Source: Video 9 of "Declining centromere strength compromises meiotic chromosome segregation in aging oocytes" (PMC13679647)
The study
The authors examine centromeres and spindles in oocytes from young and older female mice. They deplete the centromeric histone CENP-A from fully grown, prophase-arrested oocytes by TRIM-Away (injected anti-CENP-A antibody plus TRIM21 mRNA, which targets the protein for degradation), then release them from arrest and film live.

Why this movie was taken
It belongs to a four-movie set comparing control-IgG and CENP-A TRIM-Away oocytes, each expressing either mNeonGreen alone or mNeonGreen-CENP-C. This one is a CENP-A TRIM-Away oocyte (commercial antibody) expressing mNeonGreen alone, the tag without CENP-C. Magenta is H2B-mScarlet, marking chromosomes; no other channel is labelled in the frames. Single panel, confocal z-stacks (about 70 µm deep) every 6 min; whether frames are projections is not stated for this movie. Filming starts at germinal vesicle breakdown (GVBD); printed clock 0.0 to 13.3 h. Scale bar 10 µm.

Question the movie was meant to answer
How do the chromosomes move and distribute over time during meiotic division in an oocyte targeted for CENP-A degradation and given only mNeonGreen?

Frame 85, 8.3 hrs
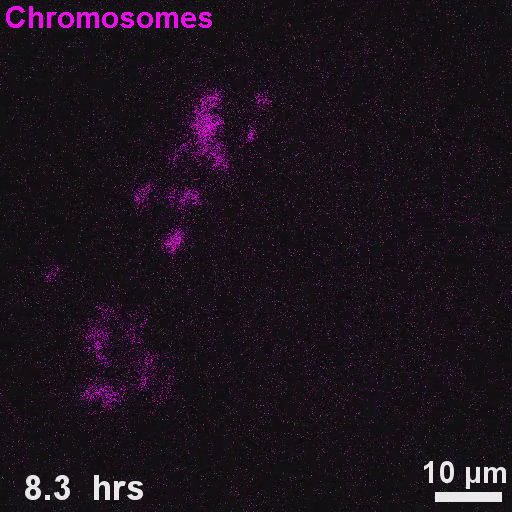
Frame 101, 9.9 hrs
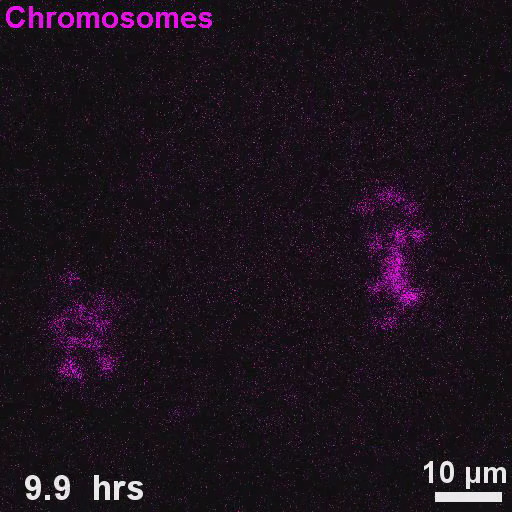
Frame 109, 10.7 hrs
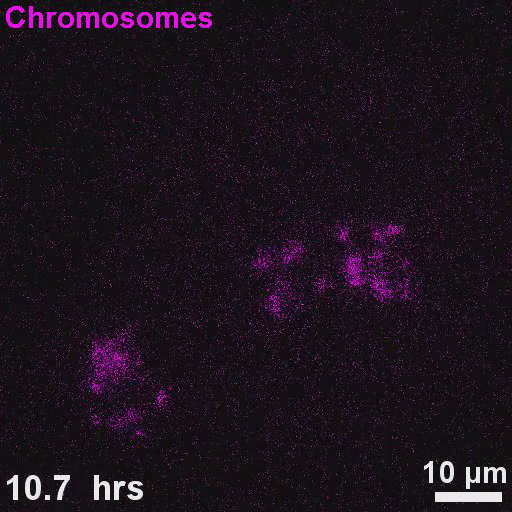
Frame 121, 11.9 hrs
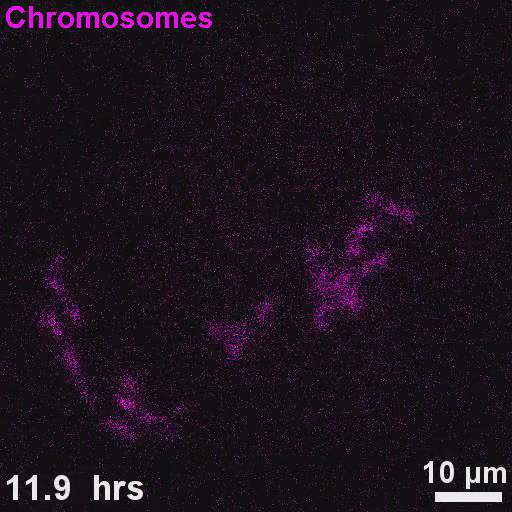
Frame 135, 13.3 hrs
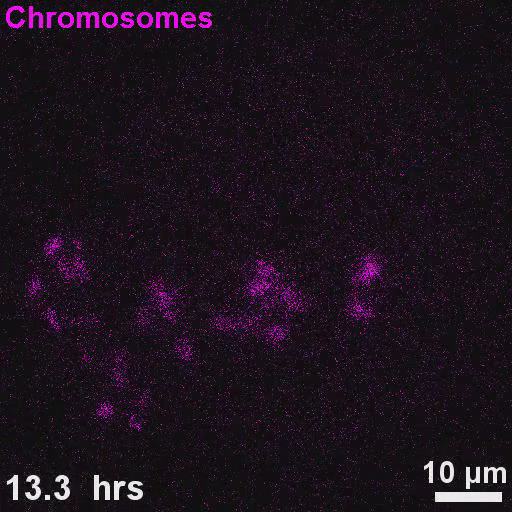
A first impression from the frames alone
Egg and polar body chromosome sets stretch into strands and split at the same time. Between 11.7 and 12.1 h both sets change together. The egg set reaches its greatest length (about 36 µm) and drops off a small cluster. The polar body set becomes a thin arc with a chord of about 30 µm, then breaks by 12.1 h into a segment along one side and a segment at the other end. Both look strand-like at 11.9 h and both are rounded bodies again by about 12.4-12.5 h. Two physically separate spindles would not be expected to elongate in the same few frames by chance. Possible causes, all inference: a shared cell-cycle signal passing through a persistent cytoplasmic bridge, an abortive anaphase II-like elongation, or a shape change of the egg that stretches both compartments. The notes describe each change but do not link them. One coincidence in one oocyte may be chance.

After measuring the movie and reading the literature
Egg and polar-body stretching not shown to be synchronized
In one centromere-depleted mouse egg, the chromosomes kept in the egg and those in the small discarded cell both look stretched near 12 hours, but the egg set had lengthened earlier and stayed long, and in most egg stretches counted in three movies the other set did not stretch, so a shared signal is not shown.

The test that would settle this, three-dimensional imaging of both spindles with the membrane in this oocyte, cannot be run: Video 9 shows chromosomes only. What follows is about projected lengths.

After meiosis I the chromosomes are divided between the egg and the first polar body. The first reader saw both sets stretch and break within five frames near 12 h and suggested a shared cause.

The shapes are real. The polar body set goes from 17 um to a 26-30 um arc that splits in two, while the egg set is 34-37 um long with a small cluster detached, without a splice or intensity jump.

The shared timing does not hold as stated. The egg set passes 26 um at 11.2 h and 34 um at 11.6 h, before the polar body changes, then stays 32-39 um long. Only the polar body set compacts again, and it re-spreads minutes later. In this oocyte 2 of 3 egg stretches leave the polar body set compact. Over frames 77-132 the raw correlation of 0.45 falls to 0.07 after detrending, a test that detects a 25% injected coupling.

One result cuts the other way. In frames 113-132 alone the two lengths rise together (r = 0.82), and the polar body following the egg by two frames gives r = 0.39, the best of nine lags. A slow, perhaps lagged, late extension of both sets is seen in this single oocyte.

Other depleted oocytes do not repeat a joint event in the two that could be measured cleanly. In Video 10 the polar body set opens into an arc beside a compact egg set; in Video 13 the egg set stretches beside a steady polar body set. Over Videos 9, 10 and 13, 5 of 6 egg stretches lack a polar body stretch. In the Video 7 control neither set stretches. Video 4 shows a spindle in each compartment; the polar body one alternates between short and bright and long and dim, nearly unrelated to the egg spindle, with one overlap. That fits turning end-on, in one oocyte. The matching proxy in Video 9 was weak.

I conclude that two independent, mobile spindles with scattered chromosomes are enough, at about 75%. Their presence and movement in Video 9 are inferred. The paper's text and legends that I read do not discuss this; its figure images were not available. The nearest paper I opened concerns protein leakage across the midbody in early telophase, not this. Nothing new is established.

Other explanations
1. Slow parallel extension of both sets late in M phase, without exchange of a signal, about 12%. For: raw r = 0.82 in frames 113-132, PB following the egg by 12-36 min at r = 0.27-0.39. Against: one trend in one oocyte; V10 and V13 do not show it.
2. Shared cell-cycle signal through an open bridge, about 4%. For: same late overlap. Against: 2 of 3 egg stretches in V9 leave the PB set compact. Bridge and reporter not imaged: untested.
3. Abortive anaphase-II-like elongation in both, about 4%. For: chromosomes near both ends of a long array. Against: gradual egg onset, PB re-compaction and re-spreading. No cyclin B or securin reporter: untested.
4. Whole-egg shape change, about 3%. Against: the sets also change separately. Membrane unlabelled: untested.
5. Z-stack motion or compression, about 2%. Against: the arc persists over frames 120-124.
Pure rotation of both sets is a form of the best explanation, not a separate share. V4 favours turning for the PB spindle. In V9 the PB proxy is weak (r = -0.22). The egg set dims as it lengthens (r = -0.74), which fits spreading, turning or fading and does not decide.

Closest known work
Nearest opened: PMC10654508 (passages): in mouse oocytes a midbody cap bounds newly made protein at the egg/PB junction in early telophase I, and disrupting it lets protein leak into the PB. Same: it concerns what passes between egg and first polar body before abscission. Differs: early telophase, about protein products, no paired chromosome-set lengths in the passages read. It shows leakage is possible when the cap is broken, hours earlier than this event.
PMC7253481 (opened, passages): mouse MII cytoplasm supports spindle bipolarization without kinetochores. Same: long bipolar spindles despite weak kinetochores are plausible. Differs: no PB dynamics in the passages read.
PMC8448345 (not opened, abstract opening): MII spindle held parallel to the cortex, rotates on fertilization. Same: spindle reorientation in mouse eggs. Differs: fertilization-triggered, in the egg.
PMC6680117 (not opened, abstract opening): live 3D chromosome dynamics in mouse meiosis II. Same: live MII chromosomes. Differs: no PB set in the abstract opening.
Left as new: nothing established; no paper on linked egg/PB set lengths turned up in eight searches, but the link itself is not supported.

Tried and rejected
First partition mixed compartments at frames 84-87 and 122-123; redrawn in a check. Egg lengths of 50-55 um at 133-135 are contaminated, so frames 77-132 were re-tested. With 133-135 included, raw r = 0.52, detrended -0.10, differences -0.18. Thresholds of 6 and 10 deviations gave raw r = 0.58 and 0.49.
Rejected: V4 and V6 chromosome lengths in a check (wrong or unstable; V4 redone from tubulin); V6 tubulin lengths (spindle breaks into pieces). Egg outline in a check: output cut off, not used.
Went against me: across the other movies several single-metric tests were nominally significant and positive (V4 raw length and detrended aspect, V13 raw spread and aspect, V10 detrended spread, V6 length differences), while others were negative (V13 detrended length r = -0.59, V10 raw length r = -0.47). Frame differences are a weak test: a 25% injected coupling gave only r = 0.03, so I rely on the detrended series and event counts. Detrending over 35 frames leaves r = 0.22, p = 0.08. Rotation in Video 9 was not shown (PB r = -0.22, p = 0.10).

